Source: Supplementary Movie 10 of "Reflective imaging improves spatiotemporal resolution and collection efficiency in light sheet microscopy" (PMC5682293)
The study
The authors image living samples on mirrored coverslips, so that a light-sheet microscope collects direct and reflected views at the same time. The views are computationally fused and deconvolved into one volume. They try the method on cultured cells and nematode embryos.

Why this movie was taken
It is a test of following a cell over a longer period through a drug perturbation. Human osteosarcoma U2OS cells express GFP targeted to mitochondria (shown in white). Sodium azide (NaN3), an inhibitor of cytochrome c oxidase in the respiratory chain, is added 13 min after imaging starts. Imaging uses two 1.1 NA views (direct and reflected), 80 planes per volume, one volume every 15 s, 200 volumes, about 50 min; the clock is in min:sec. Frames appear to be maximum intensity projections of the deconvolved volumes, seen from the coverslip, as in the matching figure. Left: wide view, scale bar 5 µm. Right: enlargement of the yellow box, scale bar 1 µm.

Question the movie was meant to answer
Does the appearance of the mitochondria change after sodium azide is added, and if so how and when?

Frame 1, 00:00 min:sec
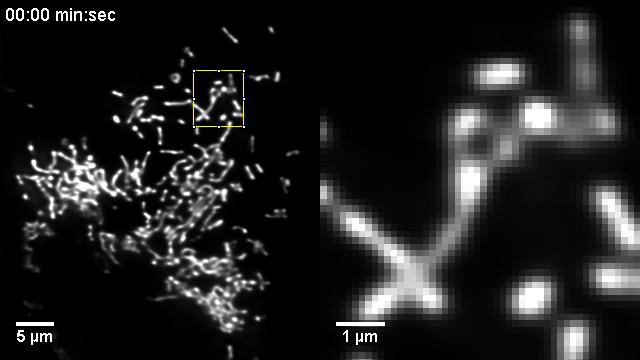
Mitochondria in this U2OS cell are in their untreated, respiring state, 13 min before azide. They mostly form slender, curved tubules, crowded in the cell's interior around a GFP-poor area that is probably the nucleus, and they thin out toward the periphery into separate short rods and dots. So the population is already a mix of tubules and small units, and later fragmentation has to be judged against that baseline. In the enlarged peripheral region, a thin tubule with brighter swellings along it lies among rods about 1 µm long. The X-shaped contact there could be a branch point or two mitochondria crossing at different depths, since this is a projection.

In mammalian cells, this shape reflects a balance: mitofusins and OPA1 fuse the membranes, Drp1 constricts and divides them, and motors carry mitochondria along microtubules. Fusion of the inner membrane depends on the membrane potential, which the respiratory chain builds by pumping protons. Azide blocks cytochrome c oxidase, the last step of electron transfer to oxygen, so it should stall pumping and ATP synthesis. The experiment asks whether that energetic failure shows up as fragmentation, rounding or loss of movement. The GFP marks mitochondrial shape and position; it does not directly measure potential or respiration.

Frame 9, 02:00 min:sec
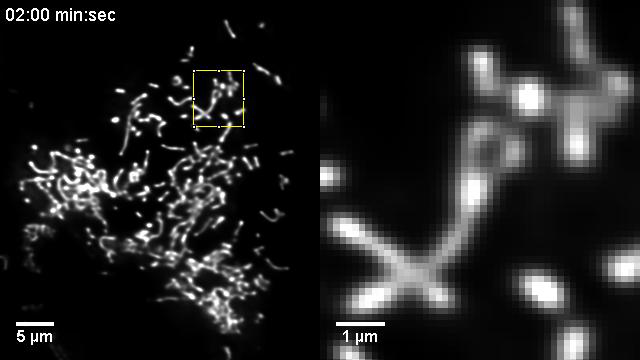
Before azide, the mitochondria are still being moved and remodelled, setting a two-minute baseline for motility. In the enlarged region, a rod about 1 µm long pivots from lying flat to nearly upright within the first minute, then tilts further, and its lower end comes close to a bright swelling. Nearby, a dim mitochondrion gradually pushes out a short arm that ends in a bright tip. Pulling by microtubule motors could produce both, although passive cytoplasmic jostling could also turn a free rod. Between the cell interior and this region, short pieces give way to a tubule several micrometres long, which could reflect end-to-end fusion, stretching or alignment.

The X-shaped contact keeps its four arms throughout, so a chance crossing of two moving mitochondria is less likely; a branch point or a stable tether fits better. The small loop also persists, but its dim link to the neighbouring swelling fades into a gap, through either division or separation of touching units. The network shows no overall fragmentation.

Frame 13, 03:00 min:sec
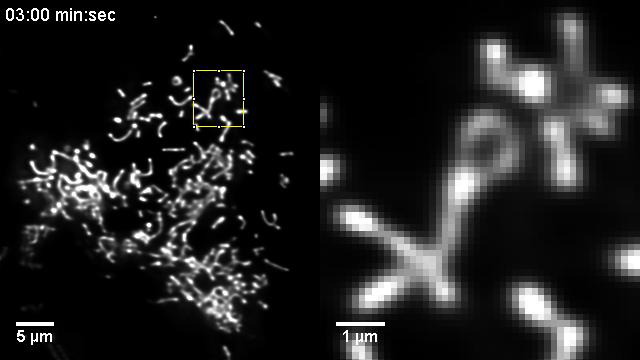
Still untreated, the mitochondria keep making and breaking contacts within a minute without a net change in network form. Near the edge of the enlarged region, the bright swelling meets the extended arm by 02:15, forming a continuous arch. By 03:00 they have parted, and the arm is nearly separate from its dim parent too. The meeting resembles the transient "kiss-and-run" contacts described in other cells, but without GFP exchange it cannot be called fusion; the arm's separation may be division or motor-driven pulling. Two rods below touch end to end and make a bent pair by 03:00, possibly tethered or fusing.

At the X-shaped contact, the looped tubule steepens and its junction shifts along the straight rod, away from the lower-left arm. This weakens the single four-way branch interpretation, favouring separate, mobile contacts. The loop now looks more complete. Elsewhere, a long tubule breaks or swings apart into shorter pieces, so local shortening alone cannot later be credited to azide.

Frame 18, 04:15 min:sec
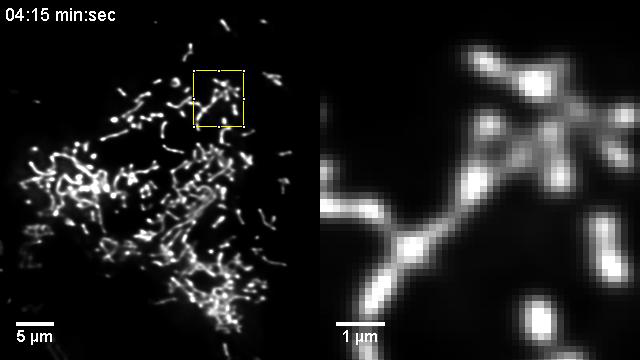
Still untreated, the mitochondria slide past one another and exchange partners while the network as a whole keeps its mixed form. At the X-shaped contact, the straight rod shifts lengthwise away from the looped tubule. Its short far end shrinks steadily and is gone by 04:00, leaving a bright bead at the junction. The looped tubule now lines up with the lower-left arm, and only a dim neck joins the rod to the bead. This sliding further favours separate mitochondria in mobile contact, probably pulled by motors. The bead could be the withdrawn tip, overlap or matrix gathered in a swelling, so fusion of the new alignment is unproven.

The bent pair separates by 03:30, which makes its contact transient and argues against stable fusion. The loop's outline becomes beaded, while its far limb meets a neighbouring rod. Another rod swings upright as it enters the region, so transport remains active before azide.

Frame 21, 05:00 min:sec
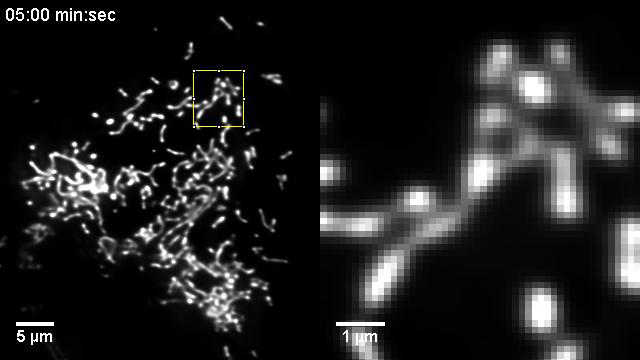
Still untreated, the mitochondria rearrange the mobile contact again, and neither pairing lasts a minute. The bright bead leaves the junction. It moves about 1 µm across to the other side of the looped tubule by 04:45, beside the end of the straight rod. This favours its being that rod's tip or a small separate mitochondrion over simple overlap, although redistributed matrix remains possible. The looped tubule and lower-left arm look continuous at 04:45, but a dim notch divides them by 05:00. That could be constriction before division or two touching units drawing apart, so the alignment still cannot be called fusion.

Around the loop, a short rod extends or slides about 0.5 µm away from the dim tubules above it, probably by motor pulling. The earlier extended arm swings upright and then draws away from its bright neighbour, while another rod turns upright and moves toward the edge of the region. The loop itself persists. Across the cell, the mixture of tubules and small units is unchanged, so this local turnover belongs to the baseline.

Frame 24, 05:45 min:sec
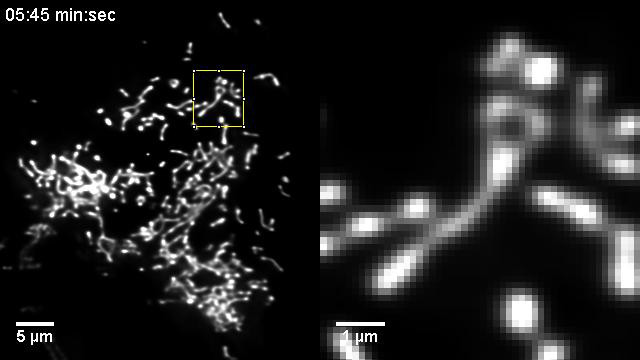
Still untreated, the mitochondria keep their mobile, mixed form, and one contact is now lasting longer. The notch between the looped tubule and the lower-left arm does not deepen into a break. By 05:45 a thin, smoothly curved neck still bridges their brighter ends, so the 05:00 reading of division or parting is weakened. "Neither pairing lasts a minute" was also too strong for this pair. Fusion is now more plausible, but close apposition below the resolution could look the same.

The straight rod pivots into line with the bead by 05:15, then becomes more beaded. The short upright rod below the loop barely moves until 05:30. Within the next 15 s it swings to a shallow slant and nearly meets a neighbour end to end, which suggests release of a tether followed by motor pulling. Above, the bright swelling and dim tubule form an arch again at 05:30, then part by 05:45, another brief contact. The loop persists.

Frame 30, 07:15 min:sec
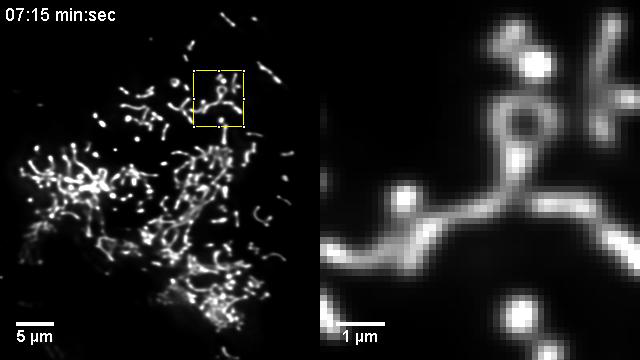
Still untreated, the mitochondria keep the loop-bearing tubule and lower-left arm joined for more than two minutes. Their neck stays intact as the arm swings flat at 06:15 and back by 06:30. By 07:00 the neck has thickened and evened out in brightness. Shared movement and matrix GFP spreading through a common lumen would explain this, so fusion is now the better reading, though not proven.

The beaded rod meets this neck side-on at 06:00, making a brief fork by 06:15. It then leaves its end bead behind as a separate dot by 06:45, through either division or parting of touching units. The rest of the rod swings down to the arm's tip by 07:00 and looks continuous with it at 07:15, leaving a short stub, but one frame cannot distinguish fusion from contact.

Beyond the loop, two rods come into line end to end, while a bent dim tubule straightens, probably under motor pulling. The loop is now a rounder, more even ring. The wider network keeps its mixed form.

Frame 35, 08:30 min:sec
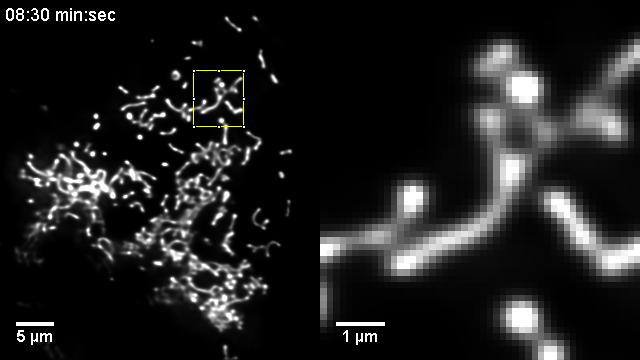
Still untreated, the mitochondria keep swapping partners while one joined pair holds. The loop-bearing tubule and lower-left arm stay continuous and evenly bright. A rod beyond the loop meets their junction by 07:30, forming a three-way fork for about 45 s. By 08:30 that rod has swung steeply away, leaving a clear gap, while the pair bends as one smooth curve. Surviving this pull after nearly four minutes together further favours fusion for the pair, whereas the fork was probably a brief contact.

The beaded rod is no longer in line with the arm's tip, so its apparent continuity at 07:15 was probably contact or overlap. Instead, it has regained a link to its "left-behind" bead, either by re-fusing or touching, or because a thin connection was never cut.

The bright swelling moves down onto the loop's top by 07:30. Between 07:45 and 08:00 a dim upright tubule swings its lower end against the loop's side, where it stays, probably pulled by motors. The loop persists but is again uneven. The wider network shows no general fragmentation.

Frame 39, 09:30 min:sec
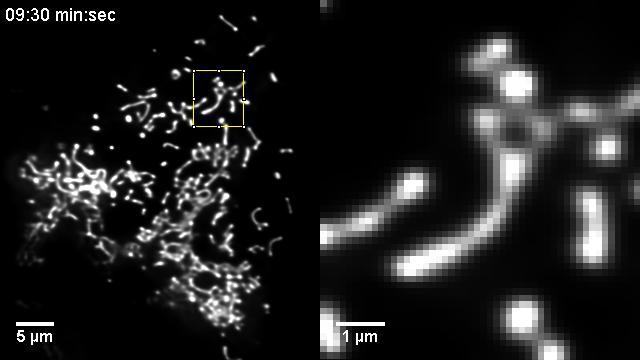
Still untreated, about three and a half minutes before azide, the mitochondria keep making and breaking contacts around a stable loop and joined pair. The rod beyond the loop swings its upper end back to the pair's junction by 09:00, while its lower end parts from its neighbour. The pair kinks toward it, then relaxes into a smooth curve as the rod leaves and turns upright by 09:30. This suggests brief tethering and motor pulling, and the pair's recovery again favours fusion there.

Beside the loop, a dim tubule sheds its bright end bead by 09:00, and the bead stays separate. Tip fission would explain this, but so would the parting of touching units. The tubule meets the loop most clearly at 09:15, after a gap at 08:45, so its contact is intermittent rather than fixed as noted earlier.

The beaded rod straightens with its end bead still attached, and the link thickens, favouring a continuous or re-fused lumen over touching. The wider network shows no general fragmentation.

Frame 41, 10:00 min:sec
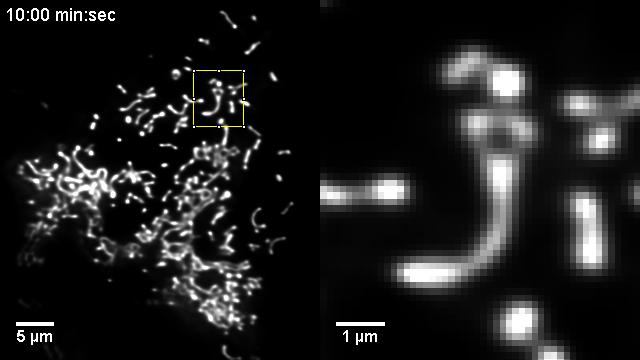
Still untreated, three minutes before azide, the mitochondria flex and shuffle contacts while the joined pair holds. The lower-left arm swings flat, bending the pair from a gentle curve into a J without a break. The bend is now dimmer than the two bright ends. Stretching or an uneven matrix could cause this, as could early constriction, but the dimming alone does not show division.

The beaded rod pivots sharply at the bead: by 09:45 its body slopes the opposite way and only a faint trace reaches the bead, but by 10:00 the rod lies flat and the link is visible again. This weakens the 09:30 inference of a continuous lumen, since a thin tether or a touching contact fits as well.

The dim tubule beside the loop draws away, leaving a clear gap by 10:00, and its shed bead approaches it at 09:45 and then parts again. The loop narrows but persists, while the upright rod hardly moves. The wider network keeps its mixed form.

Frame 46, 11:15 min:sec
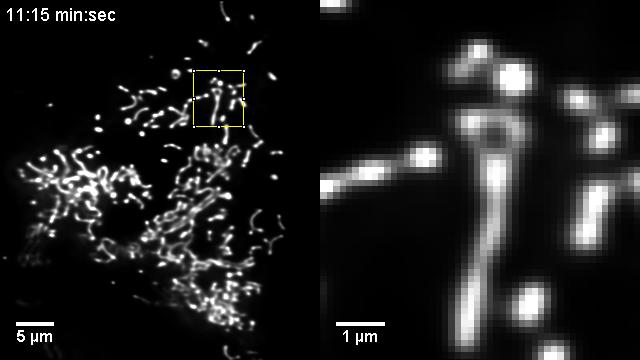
Still untreated, less than two minutes before azide, the mitochondria bend and swing without breaking. The lower-left arm of the joined pair turns gradually downward until 11:00, then its tip sweeps about 1 µm in 15 s, leaving a nearly straight tubule about 4 µm long. The dimmer bend noted at 10:00 did not become a break. It is less distinct at 11:00, and although the middle is still dimmer at 11:15, it remains continuous. Early constriction is therefore less likely than stretching or uneven matrix. The sudden swing could be motor pulling or elastic recoil after a tether let go.

The beaded rod's bead moves about 1 µm toward the loop. Their link almost vanishes at 10:45 as the rod dips, but the rod then follows the bead and a dim bridge reappears. This favours a physical tether or thin membrane neck over chance contact.

The dim tubule beside the loop gains a gap near its end by 11:15, through division or parting, while the upright rod tilts. The loop and the wider mixed network persist.

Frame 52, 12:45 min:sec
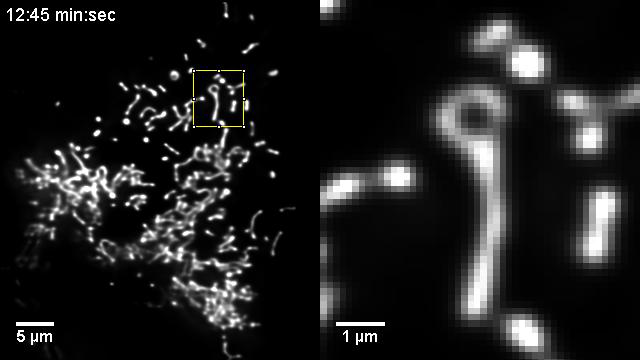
In the last moments before azide, the mitochondria keep bending, swinging and rejoining, which closes the baseline. The long joined pair bends sharply when its lower arm swings outward by 11:30, then straightens gradually from 12:15 to 12:45. Its thinner middle stays unbroken and becomes more even in brightness, so a shared, flexible tubule remains the best reading. Its swing is probably driven by motors or a tether, with elastic recoil.

The swelling beside the loop merges into its outline, and by 12:45 a clean, open ring curves directly into the tubule's upper end. The loop is probably that end curled back on itself, though overlap could look similar.

The upright rod develops a dimmer waist by 12:15 that is weaker by 12:45, so it does not divide. The gap noted at 11:15 in the dim tubule closes by about 11:45, making lasting division there less likely. The bead and its rod retreat together from the loop, still linked. The wider network shows no general fragmentation.

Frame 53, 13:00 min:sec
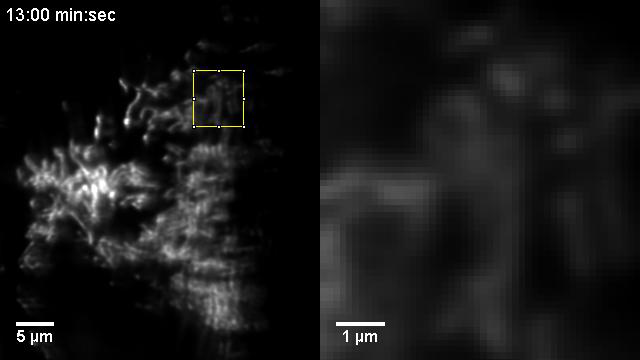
Azide reaches the cell about now, but this frame cannot yet show how the mitochondria respond. Within one 15 s step, the GFP-filled mitochondria blur and dim together, with directional smearing. Tubules nearest the crowded interior on one side remain partly resolved, while the peripheral ones nearly vanish. Adding the drug probably moved or defocused the sample, or upset the alignment of the two views, so the blur should not be read as swelling, fragmentation or loss of matrix GFP.

The long tubule and its loop survive as a faint, broad outline near their earlier position, which argues against their sudden disappearance, although their continuity cannot be judged. The bead and rod likewise blend into one streak, which is no evidence of fusion.

Azide could start blocking cytochrome c oxidase within seconds of entering, slowing proton pumping. Visible reshaping would probably take longer, because it needs altered fission, fusion or matrix volume. The untreated baseline therefore ends at 12:45.

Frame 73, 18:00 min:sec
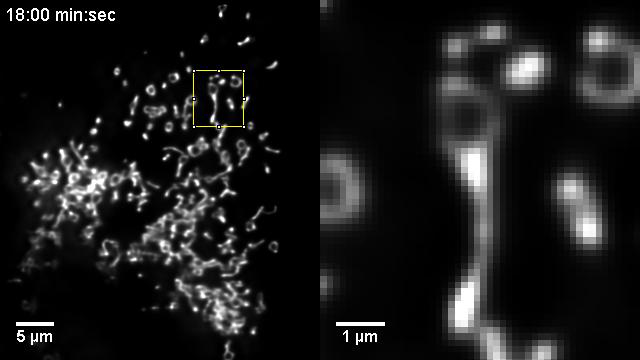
After azide, the mitochondria slow first and then round up into rings, beads and short pieces, a response beyond the baseline turnover. Movement across the cell falls to less than half its baseline within about the first minute, before any clean ring appears. Over the same minute, the long tubule's matrix GFP gathers into bright ends joined by a thin bridge, and the tubule barely swings. A dim tubule becomes a ring by 15:00–15:30, and a bent one hooks and closes by about 16:30. A dim ring clears where the old loop lay, and the neighbouring arch breaks into beads. A nearby rod shortens from about 2.1 to 1.5 µm by 16:30, but it measured about 1.6 µm before azide, so this may only be the blur clearing. By 18:00 rings and dots dominate the periphery, while the first interior rings lie among persisting tubules.

The number of separate peripheral mitochondria barely changes, so rounding rather than division explains most of this. In other cells, uncoupled mitochondria shorten into globes without fission or end-to-end fusion, and most apparent rings are indented spheres (PMC5762872). Azide depolarises HeLa mitochondria in glucose-free medium (PMC5520905), so lost potential is a plausible trigger. Slowing could reflect low ATP or lost microtubule attachment, but glycolysis may supply ATP here. Without a vehicle control, the disturbance of drug addition may contribute.

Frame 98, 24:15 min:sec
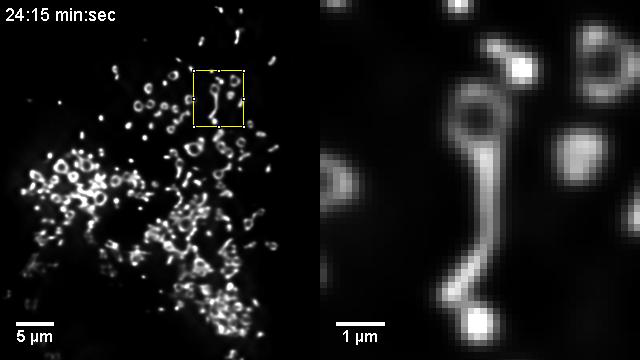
The mitochondria now round up through the cell interior as well. Rings already visible there at 18:00 spread through the crowded region by 21:00, and by 24:15 few long tubules remain. The lag behind the periphery is a few minutes at most, and crowding and lingering blur could exaggerate it. Azide diffuses too fast to explain a real lag; shape may do so, because in other uncoupled cells short mitochondria become globular quickly while long ones stay tubular and shorten gradually, even without Drp1 (PMC5762872). Division may add to this, but the number of separable interior units rises only slightly.

The two-beaded body shortens and widens, from about 1.6 by 0.5 µm to 1.1 by 0.9 µm, and by 24:15 is a single, even, rounder mass. Its beads were therefore not about to separate; swelling fits, as does a beaded or ring-shaped body turning in depth. The long tubule resists division: its bright ends even out with its thin middle, suggesting matrix GFP redistributes along a continuous lumen. The dim ring noted at 18:00 joins its upper end, possibly the earlier loop. Below, a rod contracts into a bead against the tubule's foot. Most positions barely shift, so active transport remains subdued.

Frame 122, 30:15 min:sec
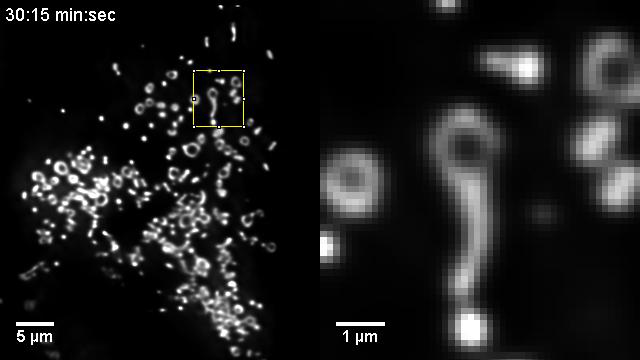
The mitochondria have largely settled into rings, beads and short rods, and the response is slowing. In the interior, the few remaining tubules give way to still more separate units by 30:15, while many peripheral rings stay recognisable and drift only slowly. Low ATP would explain both the weak transport and the persistence of these shapes, since fusion and motor movement need energy.

The round body by the long tubule narrows to a tilted oval by 25:15, turns upright, then leans the opposite way by 30:15. This weakens my 24:15 reading of swelling: a flattened disc or ring turning in depth fits better, although real shape change could contribute.

The long tubule still resists division. Its kinked foot straightens by about 28:15, then its shaft curves as the ring at its top settles roughly half a micrometre toward the foot. The ring stays attached, supporting one continuous organelle. Slackening or slow retraction is plausible; the bright bead below remains distinct.

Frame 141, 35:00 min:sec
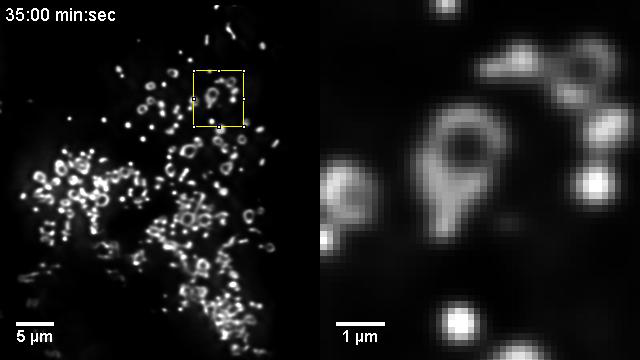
The network is largely settled, but the long tubule now gives up its elongated form by retracting rather than dividing. Its shaft straightens toward the bright bead by 31:00, its foot tilts by 32:30, and the contact between foot and bead then thins, leaving a clear gap by 33:45. The quickest change spans this release: between 33:30 and 34:15 the foot draws back about 0.7 µm and the shaft's base broadens, leaving by 35:00 a teardrop with a stub below a still-open ring. The bead stays behind, no new fragment appears and the body's total GFP signal stays nearly constant, so the shaft was probably drawn into the ring-bearing body, strengthening the case for one continuous organelle. Membrane tension acting after the bead, or another tether, let go would explain the recoil without motors. In other, uncoupled cells, tubules likewise shorten as a ring on them expands (PMC5762872). Tilting in depth could exaggerate the shortening here.

Nearby, a ring looks like two beads at 32:30, then partly regains its rounded outline, which fits turning in depth better than division. A rod becomes a round bead, by contracting or turning end-on. Another ring drifts against a tapered rod, and fusion there remains unproven.

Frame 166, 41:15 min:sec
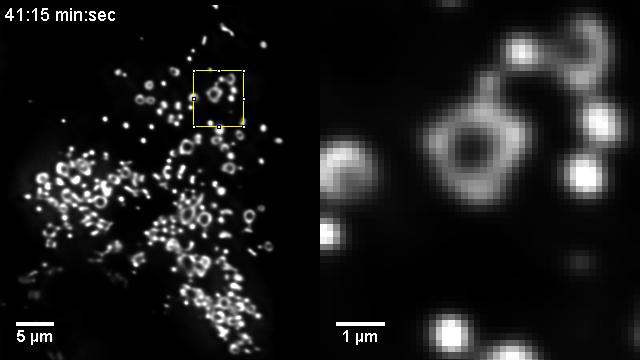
The long tubule finishes collapsing into a ring, about 23 minutes after azide. Its stub is drawn in by 36:00, with no fragment shed. The lower rim stays thicker and brighter until about 39:30, then evens out between 40:15 and 41:00, while the body's total GFP signal hardly changes. This supports retraction of one continuous organelle, with matrix GFP and membrane redistributing slowly around the ring.

The tapered rod then appears to hand its tail to this ring. The tail swings down from 36:00, comes close by 38:00 and bridges ring and bead by about 39:00. By 40:15 it has nearly parted from the bead, and by 41:15 it stands on the ring as a short stalk. Fusion followed by division would explain this, but so would division alone, with the tail merely stuck to the ring. The ring becomes angular with brighter corners, perhaps through tension at attachment points or uneven matrix.

The neighbouring ring looks beaded, then open at 39:15, then C-shaped, again consistent with turning in depth. Elsewhere, rings and beads persist with little drift and no network recovery.

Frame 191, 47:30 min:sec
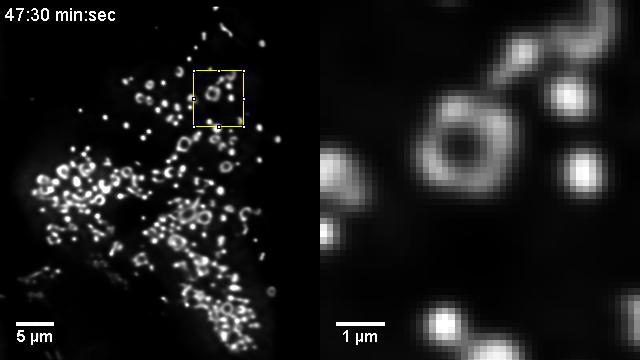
Some 34 minutes after azide, the mitochondria remain rings and beads, with slow contact changes but no network recovery. The tail that seemed to pass to the ring at 41:15 goes back to its bead. It bridges both by 42:15, thins at the ring from about 45:30, and by 47:30 projects from the bead alone across a clear gap. My fusion-then-division reading is therefore weakened: the tail probably only stuck to the ring, while a thin neck kept it joined to the bead, though re-fusion and a second division remain possible.

The ring stays closed and unevenly bright, shifting from diamond to trapezoid and then a rounded square. Because its corners persist after release, tension from the tail cannot fully explain them; uneven matrix or other tethers could.

A nearby bright bead drifts nearly 1 µm in six minutes, far slower than typical motor runs, consistent with jostling or weak, intermittent transport.

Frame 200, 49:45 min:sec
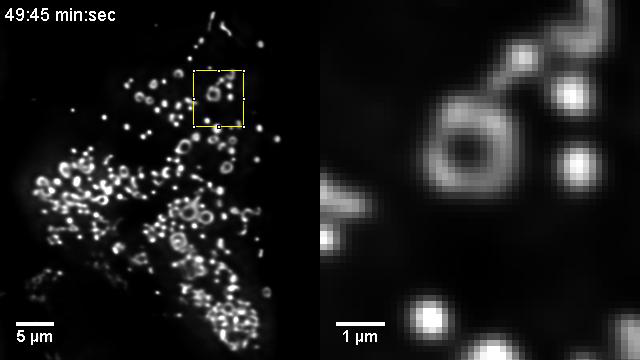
Nearly 37 minutes after azide, the mitochondria remain in their ring-and-bead state, and the recording ends without network recovery. Weak, short-range movement continues: the bead's tail, clearly separate from the ring at 47:30, comes back to the ring's edge by about 49:00 and stays against or very near it. This repeated approach and release better supports intermittent sticking or jostling than a completed fusion, although the narrow contact cannot be resolved. The ring keeps its open centre and squarish outline, so that shape is stable whether or not the tail touches.

Nearby, a broad, curved mitochondrion becomes a slender, tapered one, mostly by 49:00. A ring or disc turning edge-on would explain this, as would real narrowing.

Across the movie, the timing supports azide reducing motility within about a minute and causing rounding within a few, clearest first in short peripheral mitochondria and then through the crowded interior. Lost membrane potential and low ATP are plausible links, but neither was measured, glycolysis may sustain ATP, and there is no vehicle control.

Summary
Mitochondria keep their shape through a balance of fusion, division, membrane tension and motor pulling, all of which ultimately depend on energy. For the first 13 min, this U2OS cell held a mobile mixture of tubules, rods and dots. Contacts formed and parted within a minute or so, although one end-to-end pair stayed joined from about 05:00 and flexed as a single tubule about 4 µm long by 11:15. Azide arrived at about 13:00, when blur hid the first moments of the response. Movement fell to less than half within about a minute. By 15:30–18:00 peripheral mitochondria were rings, beads and short pieces, although their number hardly changed. The first interior rings were visible by 18:00, spread by 21:00, and few long tubules remained by 24:15. The long tubule never visibly divided; it lost contact with a neighbouring bead, shortened fastest at 33:30–34:15, became a ring by about 36:00 and kept nearly all its GFP signal. Rings and beads persisted to 49:45 without recovery. Azide probably acted by stalling proton pumping and so lowering membrane potential, perhaps with low ATP, but the movie measured neither.

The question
Yes: mitochondrial appearance changes after azide, from mostly tubules to rings and beads. The movie answers whether and when clearly for this cell, and how only partly. Frames from 00:00 to 12:45 give a stable mixed baseline; those from 13:15 to 14:45 show slowing, those from 15:00 to 18:00 the peripheral change, those from 18:00 to 24:15 its spread inward, and 49:45 its persistence. Individual mitochondria curl, shorten or retract. Separable interior units become only slightly more numerous, so some division there is likely but single events cannot be followed. Blur hides the response's exact onset. With one cell, no vehicle control and no washout, the timing supports azide as the cause without proving it or testing reversibility.

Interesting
1. A long tubule becomes a ring without visibly dividing. Its pre-azide loop may have seeded the ring, with tension drawing in the shaft once its foot came free of a bead. In other, uncoupled cells, long tubules also shorten as a ring on them expands, without fission (PMC5762872). I am fairly sure of the retraction, but not of the loop's continuity. Photoactivating matrix GFP at one end would test continuity; Drp1 loss would test whether azide rings need division.

2. Peripheral mitochondria look round a few minutes before most interior ones. Longer, connected tubules may round more slowly, as in uncoupled cells (PMC5762872), or local energy state may differ. I am only moderately sure of the lag, because crowding and lingering blur could hide early interior rings. Azide depolarises HeLa mitochondria in glucose-free medium (PMC5520905), yet in fibroblasts reversed ATP synthase can hold the potential when respiration is blocked (PMC11089353). Potential and ATP sensors, with single-mitochondrion tracking, would separate these explanations.

3. Rings last over half an hour, and some seem to turn edge-on. They could be true doughnuts, cups or hollow swollen bodies; after uncoupling, most apparent rings proved to be indented spheres with no through hole (PMC5762872). Projection cannot decide, and the GFP's exact compartment is not stated. I am sure they persist, but unsure of their form. The original volumes, matrix and outer-membrane labels, and electron microscopy would resolve it; washout would test reversibility.

